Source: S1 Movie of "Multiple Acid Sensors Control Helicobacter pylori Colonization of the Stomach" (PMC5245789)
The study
The authors film live, swimming H. pylori in broth while a fine glass micropipette releases a test solution, making a microscopic chemical gradient from one point, and compare wild type with mutants lacking chemoreceptors.

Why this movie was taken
Earlier work reported hydrochloric acid as a repellent and urea as an attractant, and linked the chemoreceptor TlpB to sensing both. Here the needle holds a mixture of 5 mM urea and 50 mM hydrochloric acid. Two panels: left, wild type (WT); right, ΔtlpB, a mutant lacking TlpB. Phase-contrast video microscopy, 32x objective, heated stage (37°C), recorded at 30 frames per second; no fluorescent marker. The micropipette tip comes into each field from the left. The printed clock runs from -4 s to about 40 s; time zero is when the needle is introduced. The culture medium is about pH 6.7, with no detectable urea before the test. No scale bar is seen in the frames supplied.

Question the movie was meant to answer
How do wild-type and ΔtlpB bacteria swim and distribute around a point source of urea and acid together, and do they differ?

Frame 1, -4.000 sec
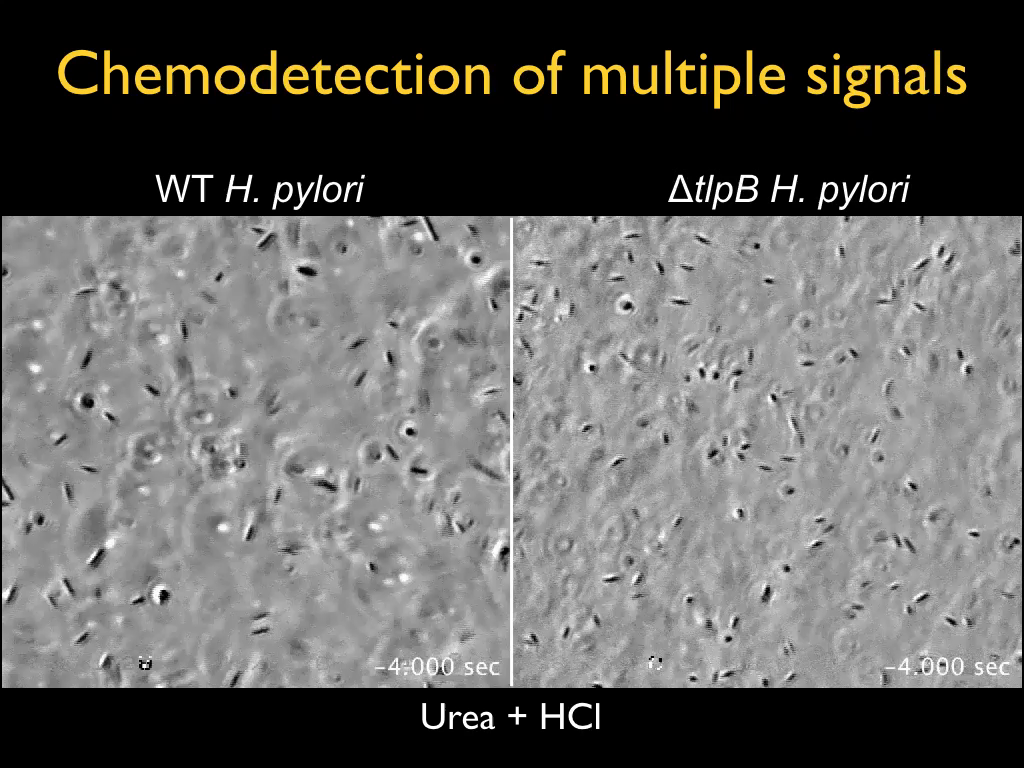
Each panel holds a population of free-swimming *H. pylori*, rod-shaped bacteria driven by a tuft of sheathed flagella at one pole. From other work, chemoreceptors control the kinase CheA, which phosphorylates CheY; CheY-P makes the flagellar motors switch direction, so the cell reverses. Attractants suppress reversals and prolong runs, while repellents promote them, and that biases an otherwise random walk. TlpB is a membrane receptor whose periplasmic domain binds urea, and it has also been linked to acid sensing. Urea matters to this organism because its urease splits it into ammonia and CO2, which neutralizes acid.

The needle will therefore deliver conflicting cues: urea, which should attract, and acid, which should repel. The test is which one wins in wild type, and whether cells lacking TlpB, but keeping other receptors, decide differently.

Before the needle arrives, both strains are dispersed, with rods pointing in many directions and no consistent clearing or accumulation around a point, as expected without a gradient. Several cells appear as comb-edged doubles, probably from video interlacing of fast movers, which suggests that both strains swim. Dots and rings are probably cells seen end-on or out of focus. One still cannot reveal reversal rates, and the strains' apparent differences in size and density are not evidence about chemotaxis.

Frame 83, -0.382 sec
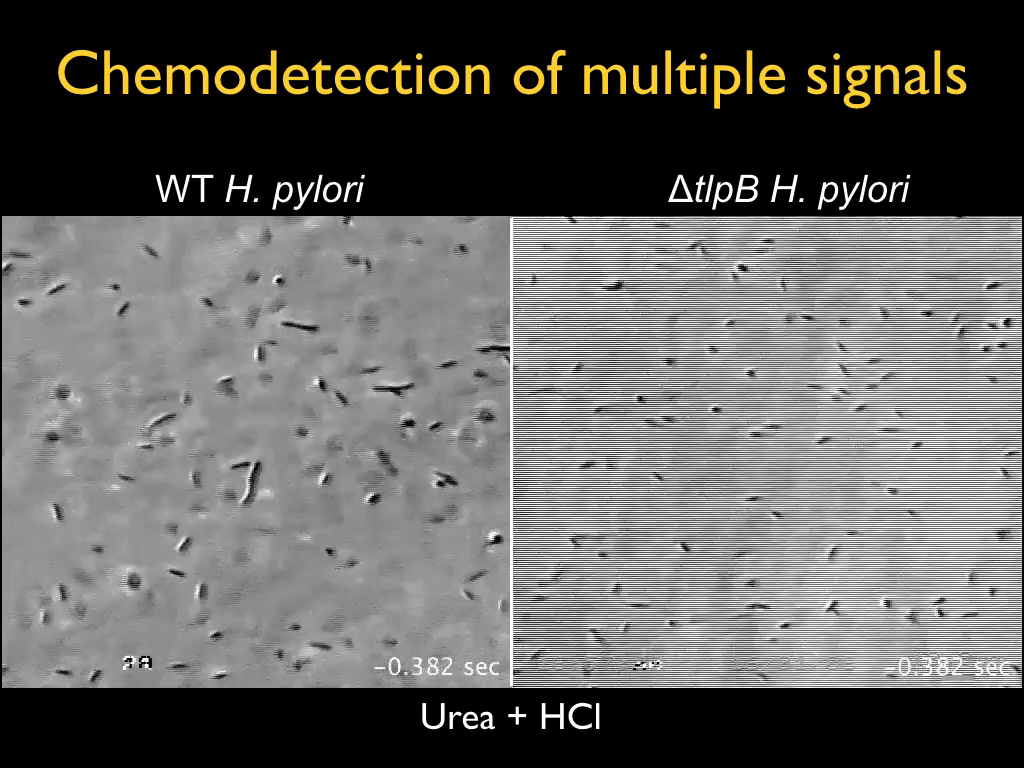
Both strains are still swimming without a gradient, so this interval serves as their baseline. Small rods in each population keep turning up in new places and orientations within fractions of a second, with no shared heading and no lasting cluster or empty zone. By the recorder's scale bar, followed cells move at a median of roughly 12 µm per second in both strains, and the fastest tenth above 25. That strengthens the earlier inference of motility and indicates that cells lacking TlpB swim as well as wild type, as expected if the receptor steers the flagellar motors rather than powering them. Individual reversals cannot be followed reliably at this spacing.

A few wild-type cells are much longer and shift position more slowly than many short rods; they are probably pre-division or unseparated cells, carrying more drag.

Just before time zero, fewer mutant cells are visible and the wild-type out-of-focus rings fade, although the same rings and long cells keep their places. So abrupt a loss of contrast in both panels points to an optical disturbance, perhaps the approaching needle, not to bacteria fleeing. No tip is visible yet, so neither cue can be credited with an effect.

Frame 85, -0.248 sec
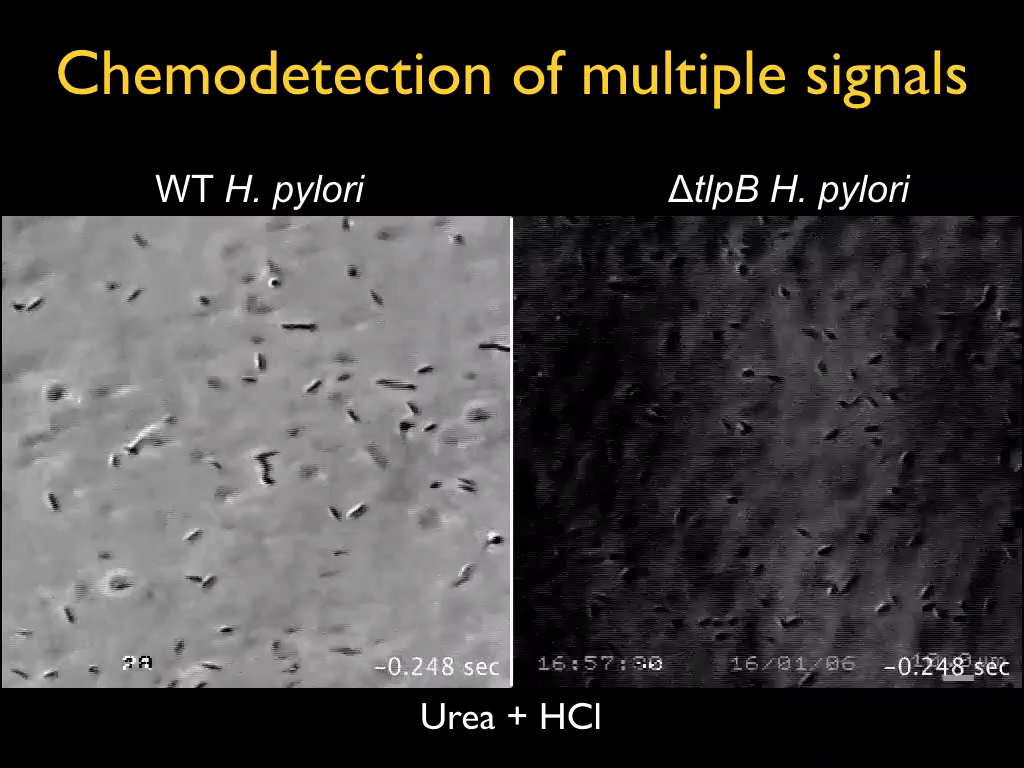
Neither population has redistributed in this 0.13 s step, and both still appear to be swimming without a gradient. From other work, *H. pylori* swims at tens of micrometres per second, so a cell could cover only a few micrometres here, too little for biased reversals to build a cluster or a cleared zone. Short wild-type rods have turned or moved, while several long cells remain almost in place, consistent with their slower motion.

The ΔtlpB field darkens abruptly, most deeply on the side where the needle will enter, but rods remain visible across much of it. The descending pipette or its holder is probably disturbing the phase illumination, so fewer visible cells on that side is not evidence of repulsion. No tip is visible in either panel, so exposure to urea or acid cannot be shown.

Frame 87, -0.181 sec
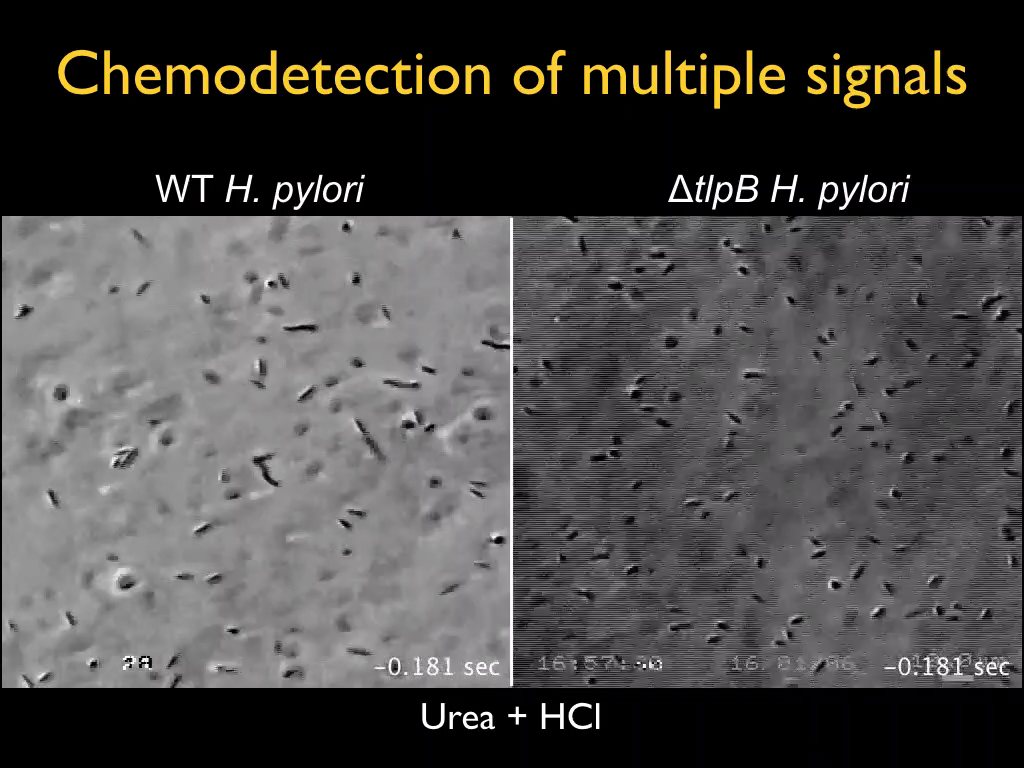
Cells lacking TlpB are still spread throughout their field, including the side where the needle will enter. Many distinct rods become visible there as the illumination recovers. At typical *H. pylori* speeds, a cell would cover only a micrometre or two in this 0.07 s step, so these bacteria cannot have swum in from elsewhere. They were already there, hidden by the darkening. This supports the earlier view that the apparent loss was optical and not repulsion, with the passing pipette still the probable cause.

Wild-type cells also remain dispersed and differently oriented. Several long cells hardly move, while short rods shift or turn. One long cell near the middle looks sharper and darker than the faint rod at about that place before, probably because it tilted or swam into the focal plane.

With no tip visible, neither strain shows a response that can be assigned to urea or acid, and the baseline holds for both.

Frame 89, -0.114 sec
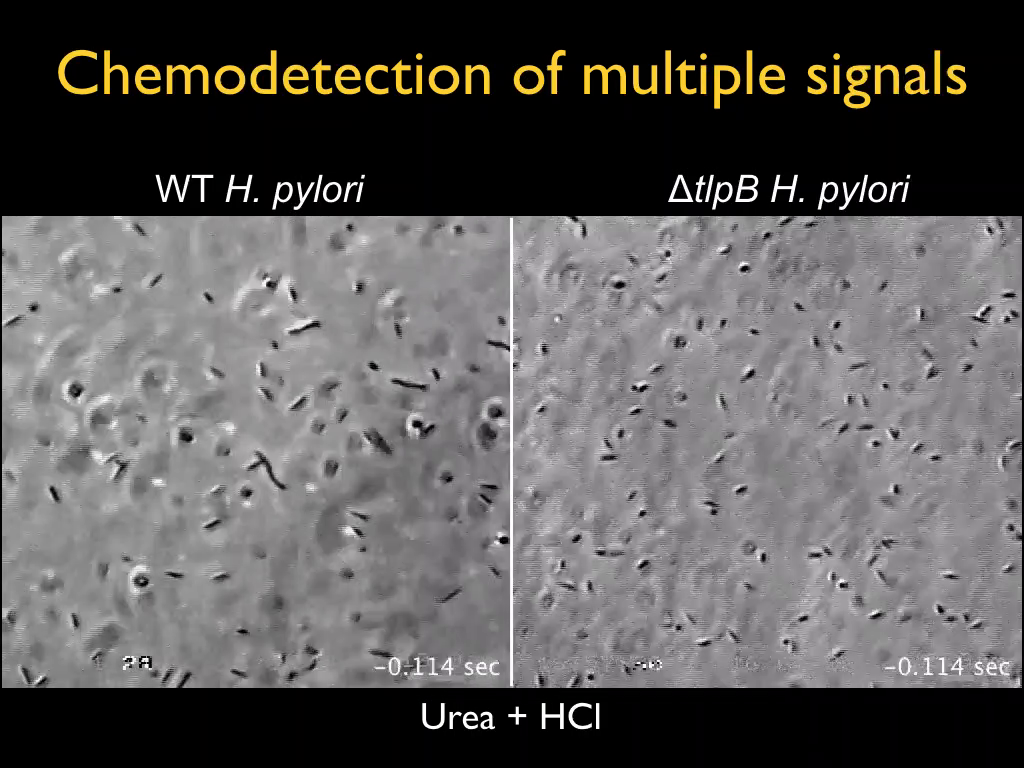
Both populations are still spread out and swimming without a visible gradient, and this 0.07 s step gives chemotaxis almost no time to act. As the ΔtlpB illumination becomes nearly even, mutant rods remain across the field, including the needle side. Many lie only slightly away from their previous positions, while others turn, which further supports shading over repulsion.

Wild-type out-of-focus cells appear more clearly as rings, and several move the same short way, away from the needle side, while many sharp rods move less. Chemotaxis biases individual random walks and would not shift cells in step this fast. Recovering illumination probably displaces defocused images, though fluid pushed by the needle could also contribute.

One long wild-type cell near the middle now looks shorter and blurred, consistent with tilting out of focus. No tip is visible, so neither strain's response to urea or acid can be judged.

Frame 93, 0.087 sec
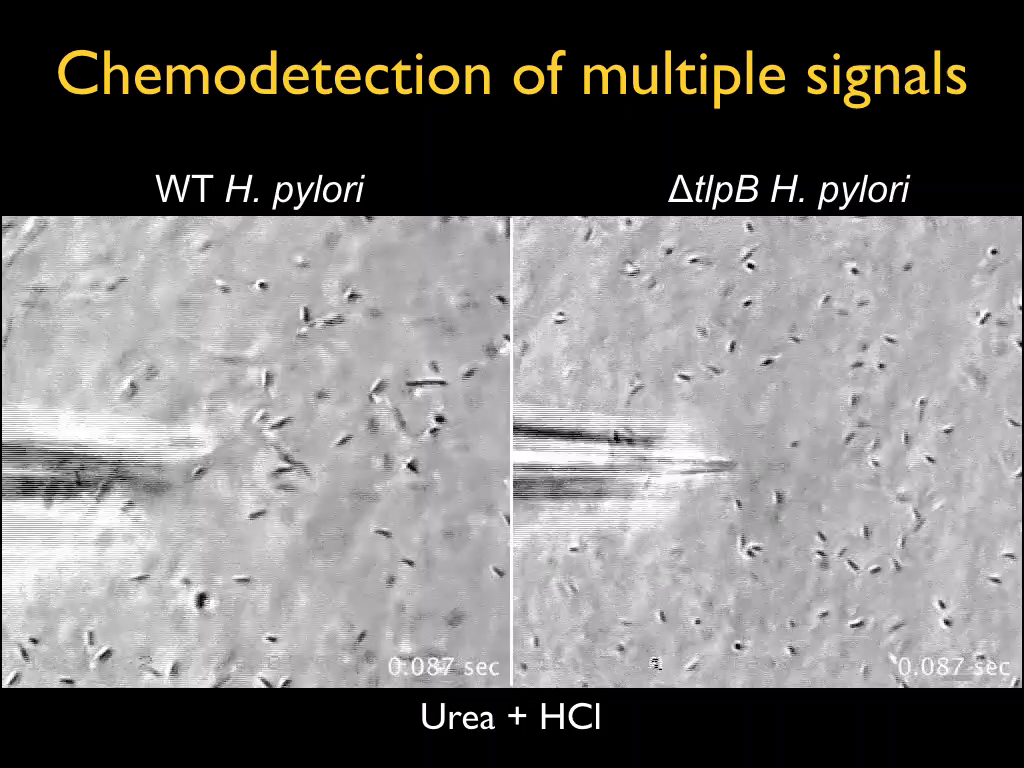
Both strains now face the needle's urea-acid mixture, but neither has visibly clustered or fled. Urea and acid can diffuse roughly tens of micrometres in 0.1 s, so the nearest cells have probably begun to sense them, although the broth's buffering should confine the acid. From other work, bacterial receptor-to-motor signalling takes a sizeable fraction of a second, and redistribution takes longer.

Several long wild-type cells shift several micrometres away from the entering needle, not all equally, then nearly stop once the tip is in view. Shared movement by these slow swimmers fits displaced fluid, strengthening that option from my last note; the unequal steps argue against a simple shift of the field. Among short wild-type rods, two neighbours appear to separate in opposite directions, as independent swimmers would.

Wild-type rods lie close to the tip, whereas ΔtlpB rods are sparser there. Mutant rods were visible in that area just before entry, so their sparse zone appears with the needle, too fast for chemotaxis. Pushed fluid and the needle's bright halo probably explain it, so it is a starting distribution, not evidence about TlpB.

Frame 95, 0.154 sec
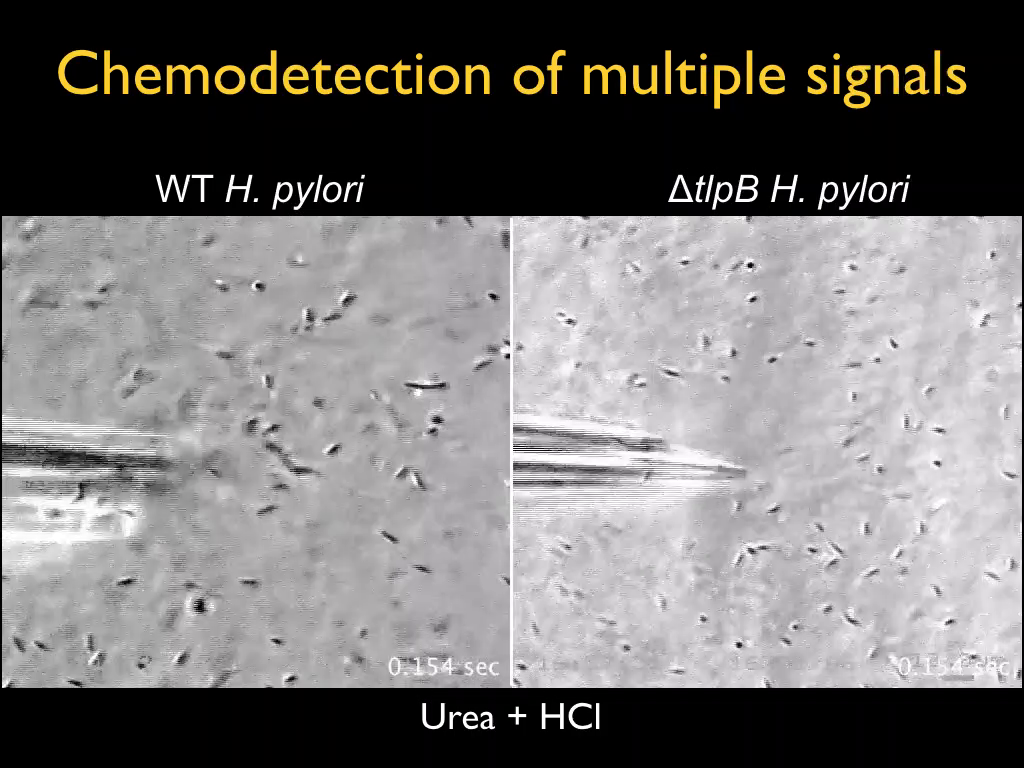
Neither strain has redistributed around the urea-acid source in this 0.07 s step. Wild-type rods still lie just ahead of the tip, and several long cells barely move while short rods shift in different directions: some slightly away from the needle, at least one apparently toward it. That mix looks more like independent swimming than shared flow or collective flight. Cells near the tip may already be sensing urea and acid, but a changed reversal rate would need longer to show as clustering or clearing.

ΔtlpB rods remain scattered, still sparse immediately around the tip, so the starting difference simply persists.

The mutant's needle tip moves slightly farther in, and the wild-type needle's halo contracts sharply, so both needles are probably still settling. The gradients are therefore likely still forming and being stirred, and this frame cannot show which cue wins or what TlpB contributes.

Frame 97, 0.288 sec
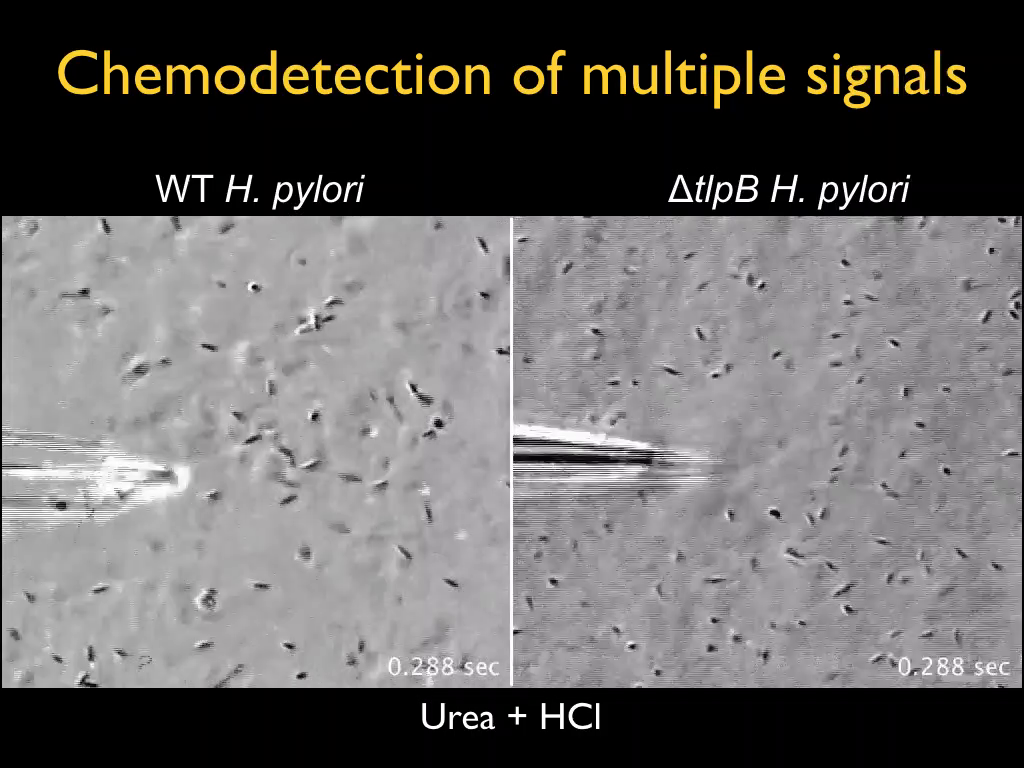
Neither strain has yet turned the urea-acid mixture into a visible redistribution. In 0.13 s a typical swimmer covers only several micrometres, and biased reversals need many such runs to build a cluster or a clearing. Wild-type rods remain loosely grouped ahead of the tip, about as before. The slight rise in visible rods there could come from sharper focus or chance arrivals. A rod beside the tip stays close to it, so acid has not obviously driven it off, although one cell says little about attraction.

ΔtlpB rods also remain scattered, with the sparse area ahead of the tip neither clearly growing nor filling. Some mutant rods hardly move while neighbours turn or change place, which fits individual swimming more than a shared current.

The mutant's needle tip has blurred and appears to draw back, whereas the wild type's has sharpened. That supports continued needle adjustment, so the two strains probably do not yet face equivalent, steady gradients.

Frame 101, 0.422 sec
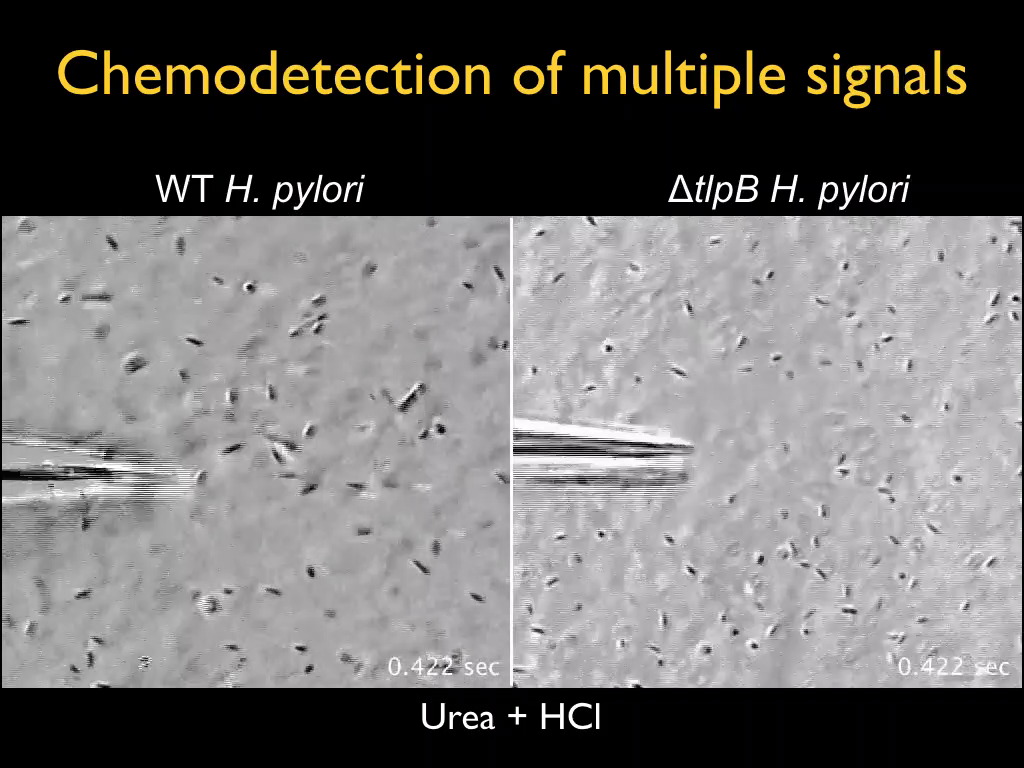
Neither strain has responded as a population, but one mutant rod shows the movement that chemotaxis would act on. This ΔtlpB cell, beyond the needle's upper edge, moves steadily along its own long axis while several neighbours hardly move and others head in different directions. That looks like a short run driven by its flagella rather than a current, and it fits motors that still work without TlpB. Its path leads away from the tip, but a single run cannot show repulsion.

Wild-type rods remain loosely gathered ahead of the tip, perhaps slightly fewer. The rod I described as staying beside the tip is no longer distinct there. It may have swum off or left focus, so its earlier presence says nothing about tolerance of acid.

The sparse zone ahead of the mutant's tip persists without clear growth. That tip has drawn back and sharpened, so the urea-acid gradient is probably still being disturbed and the strains cannot yet be compared fairly.

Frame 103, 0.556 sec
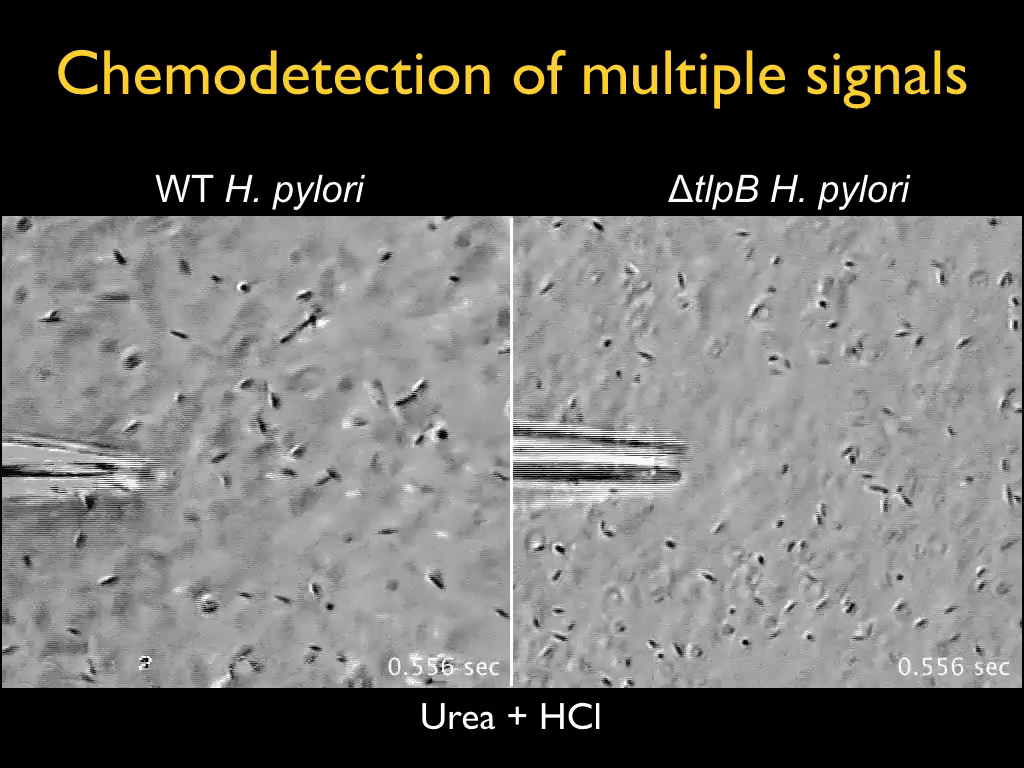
Neither strain has redistributed, but ΔtlpB cells keep making straight, individually directed runs with the needle present. The rod noted beyond the needle's upper edge has probably continued along its long axis by two or more body lengths, still moving away from the tip. A nearby rod travels along a different axis, another moves partly back toward the needle's level, and two dot-like cells barely move. Shared flow would not produce that mix. It fits flagella driving each cell separately, without an obvious common flight from acid.

The mutant's sparse zone ahead of the tip persists without clear growth, while wild-type rods remain loosely grouped ahead of theirs. Slow wild-type cells farther away hardly move, so no strong current reaches them.

More mutant cells now appear as rings, probably from a focus change, which makes counts less reliable. Both tips have retreated slightly and the wild-type one has blurred, so neither needle has settled and the gradients remain unequal.

